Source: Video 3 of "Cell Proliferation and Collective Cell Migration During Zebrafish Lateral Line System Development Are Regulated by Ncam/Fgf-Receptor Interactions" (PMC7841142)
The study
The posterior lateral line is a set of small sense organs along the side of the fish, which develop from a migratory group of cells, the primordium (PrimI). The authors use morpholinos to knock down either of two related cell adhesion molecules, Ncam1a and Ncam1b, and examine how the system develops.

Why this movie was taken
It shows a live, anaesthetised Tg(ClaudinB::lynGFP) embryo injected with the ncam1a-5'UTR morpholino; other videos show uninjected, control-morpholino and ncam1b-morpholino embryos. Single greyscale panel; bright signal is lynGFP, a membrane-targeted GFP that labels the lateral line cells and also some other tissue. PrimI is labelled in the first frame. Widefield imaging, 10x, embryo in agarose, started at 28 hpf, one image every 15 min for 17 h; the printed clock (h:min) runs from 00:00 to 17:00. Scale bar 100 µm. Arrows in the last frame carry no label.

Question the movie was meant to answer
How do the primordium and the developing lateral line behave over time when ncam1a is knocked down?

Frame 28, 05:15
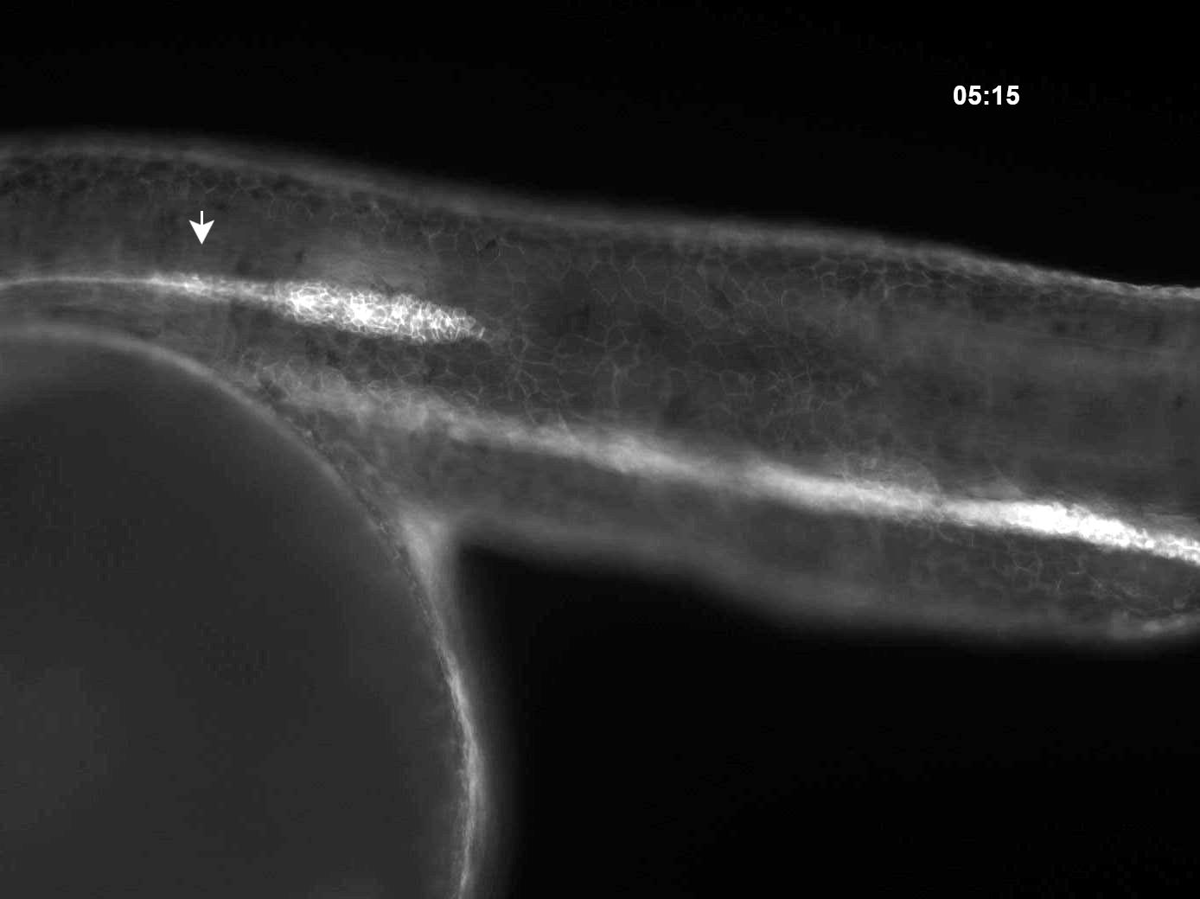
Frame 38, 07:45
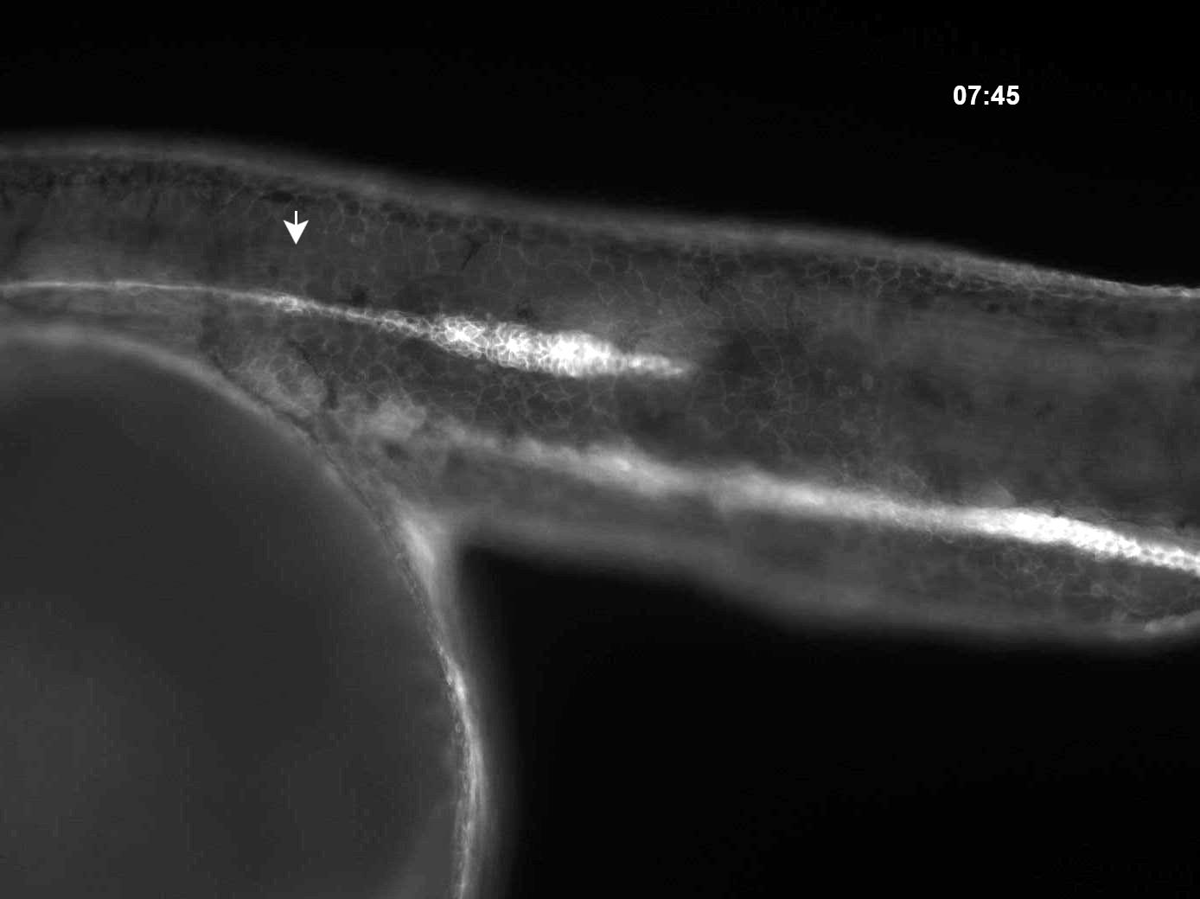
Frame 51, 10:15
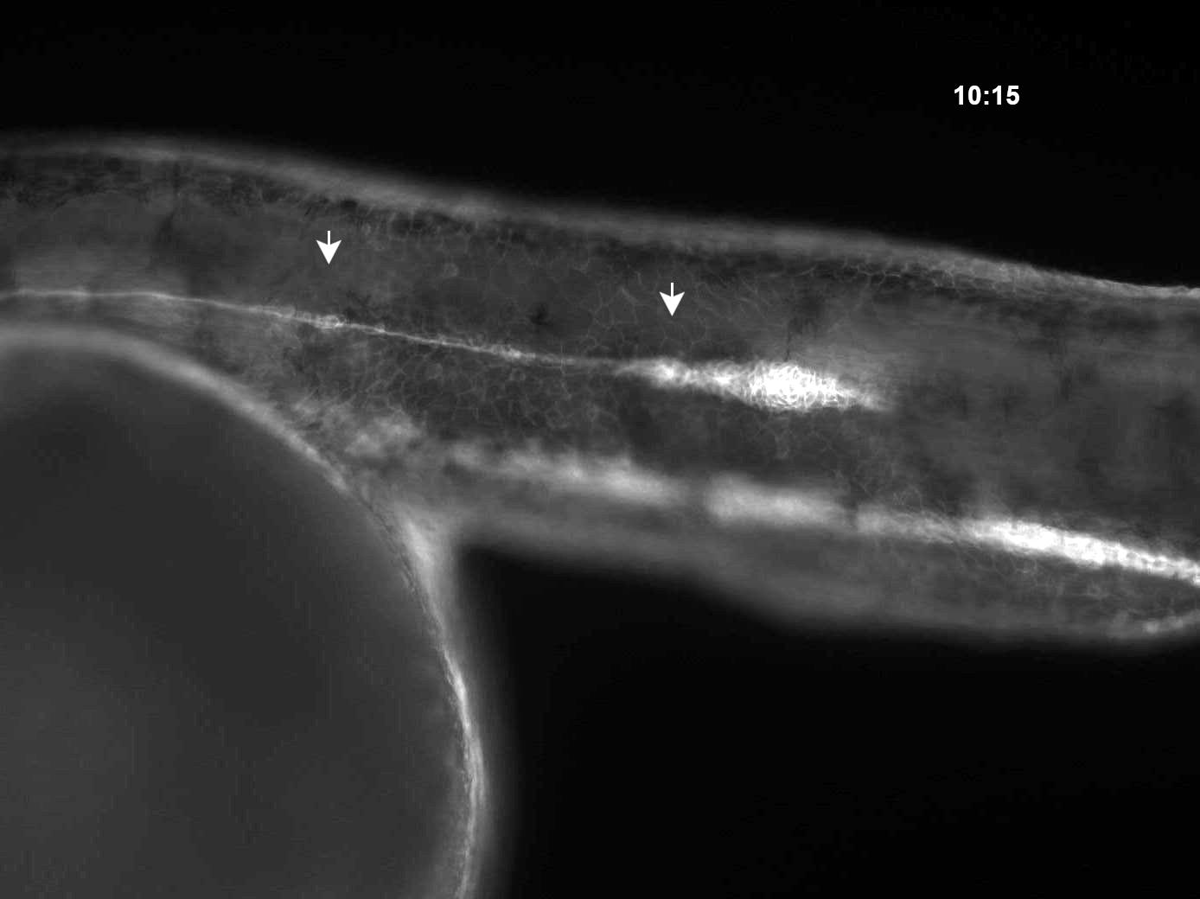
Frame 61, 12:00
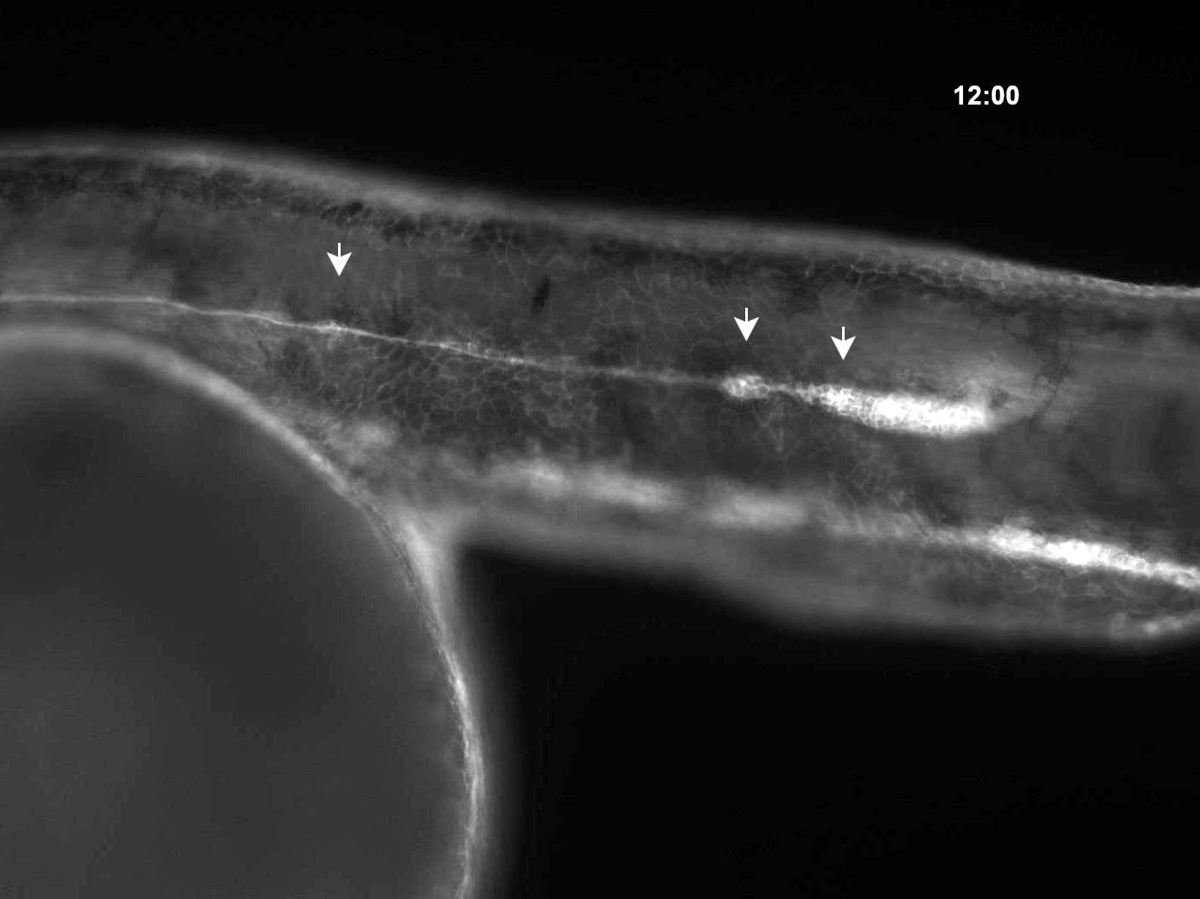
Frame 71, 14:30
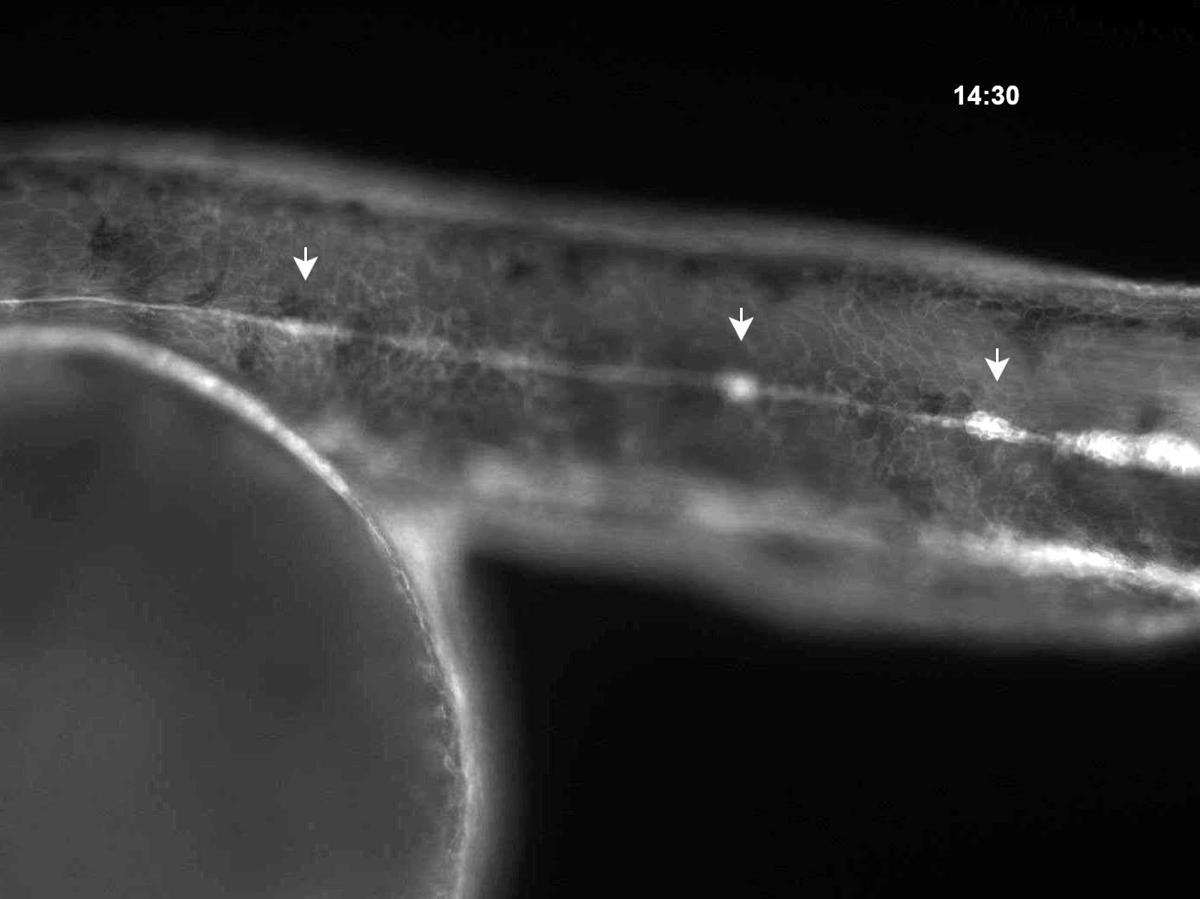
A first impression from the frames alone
Organ size increases tailward: the first cluster dwindles to a flat thickening, the second is a compact knot, the third a larger round one. Seen: the first released group starts as an elongated multicellular body (05:00-05:45), shrinks to a few cells by about 08:00 and never rounds up, even at 17:00. The second becomes a small compact knot by about 12:15, and the third condenses into the largest, roundest knot by 16:15. As described in the notes, the control-morpholino embryo's first cluster is its plumpest, but the uninjected embryo also has a small strung-out one. Inference: early trailing cells may lack enough mutual adhesion or rosette organisation to stay together and leak into the strand. Adhesion could then recover as the morpholino dilutes or as other adhesion molecules take over, so later organs are better built. Normal variation, focus and saturation remain alternatives.

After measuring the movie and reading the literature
First cluster thin; tailward size order not specific
In this one ncam1a-knockdown fish the first sense-organ cluster is stretched into a thin thread and ends smaller than the next two, but one of two control fish shows the same order in its first three clusters, so the order is not evidence that adhesion fails and then recovers.

The lateral line primordium crawls tailward and leaves clusters that become sense organs. The first reader saw better-built clusters towards the tail in an ncam1a-knockdown fish, and suggested that adhesion is weak at first and recovers.

The limits come first. This is 1 ncam1a-only live embryo with 3 clusters. No nuclear count, rosette marker, cell track or Ncam1a level is available, so the proposed cause is untested.

The order is present at the end: 34k, 53k and 74k, the third saturated, against an empty-strand range of -21k to +20k. In the sharp frame at 12:00 the first cluster is a few cells on a thread and the second a resolved knot; simulated blur keeps that gap.

The history differs from the description. The body marked at 05:00 was still being towed and travelled about 100 µm before halting at about 08:45. Its excess fell to 1-9k, then read 18-44k after the focus change at frame 63. Whether that rise is regrowth, focal depth or overlying skin cannot be told.

The order is not specific to the knockdown. It appears among the first three clusters in 1 of 2 controls (uninjected 44k, 53k, 70k, then 22k and 69k) and not in the control-morpholino embryo, whose first cluster nevertheless halves with time. A second ncam1a morphant, fixed for Fig. 1B, has a compact first organ and no tailward gain, and the double knockdown keeps a compact first cluster. ncam1a-morphant primordia at 36 hpf still show rosette-like foci. Recovery by morpholino dilution is therefore unsupported.

Evidence against my reading: two hours after halting, this first cluster measures 3k, against 51k and 74k for the control first clusters, and its ratio to the second cluster is the lowest of the three embryos (0.65, against 0.83 and 1.17). Exposure differs between movies, and an uninjected fourth cluster is comparably low (8k), but a real defect of the first organ remains possible. If so, altered migration is as open as adhesion, since cxcr4b is reduced in ncam1a morphants.

I favour ordinary variation plus stretching of the towed first group (about 65%). The paper reports shorter migration and fewer organs for ncam1a, and disintegration only for ncam1b. The nearest opened result is sox2/sox3 loss, with unstable first organs and more stable later ones (PMC12190404). What is left as new is one possible case. Nuclear counts at equal age in many morphants, mutants and controls would decide.

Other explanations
1. ncam1a loss makes the first proneuromast poorly formed or poorly cohesive (about 20%). For: age-matched c1 is far below both control first clusters; a few cells at 12:00. Against: Fig. 1B L1 compact; double knockdown keeps a compact first cluster; rosette-like foci and normal erm, BrdU at 36 hpf; n=1. The route need not be adhesion: only about a quarter of ncam1a morphants express cxcr4b (Fig. 6D), so altered migration is an alternative.

2. Recovery as the morpholino dilutes or other molecules take over (about 3%). For: order in time. Against: the order occurs in 1 of 2 controls and not in Fig. 1B. Ncam1a over time was not measured; test cannot be run.

3. Imaging as the whole cause (about 7%). For: saturation of c3, focus step at frame 63, uneven focal depth. Against: sharp frame 61 already gives c1 9k, c2 49k, and simulated blur keeps the gap.

4. Age at the final frame (about 5% as the whole cause): c3 is youngest and control-morpholino c1 loses signal with age. Against: at equal age c1 is still below c2 (3k against 48k at 2 h).

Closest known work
Nearest opened paper: PMC12190404 (passages found by keyword). In sox2/sox3 morphants the first neuromast is delayed in 10/10, and in 6/10 initial neuromasts are poorly formed and fall apart, some cells rejoining the primordium, later ones being more stable. Same: poor first organ, better later ones. Differs: gene; our c1 persists. Left as new: only a possible poor first organ in one ncam1a morphant.

PMC7841142 (source, passages read): ncam1b-morphant proneuromasts disintegrate after release; different paralog.

PMC5235355 (passages read): Notch controls organ size and rosette stability; mib1 neuromasts fragment.

PMC13026480 (passages read): stable ncam1b mutants have mild phenotypes with ncam1a upregulation, a caution about morphants; no ncam1a size data in the passages read.

PMC13405218 and PMC12190344 (abstracts only): slowing trailing cells splits a rosette into smaller ones; relevant to a stretched cluster, not tested here.

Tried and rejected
Arrow at 05:00 as deposition time: rejected, the group keeps moving until about 08:45 or later. Kymograph path partly misplaced for c2 and c3, so sizes come from 2D tracks. Values for c2 and later clusters before separation were discarded; control-morpholino c3 at 1-2 h is contaminated by the adjacent trailing tissue. Defocus as sole cause of the c1-c2 gap: rejected. Age alone as cause: not supported by the age-matched comparison. Cross-movie brightness is only indicative because exposure is unknown; within-movie ratios are given too. Cell counting, adhesion and residual Ncam1a: cannot be measured from these movies.

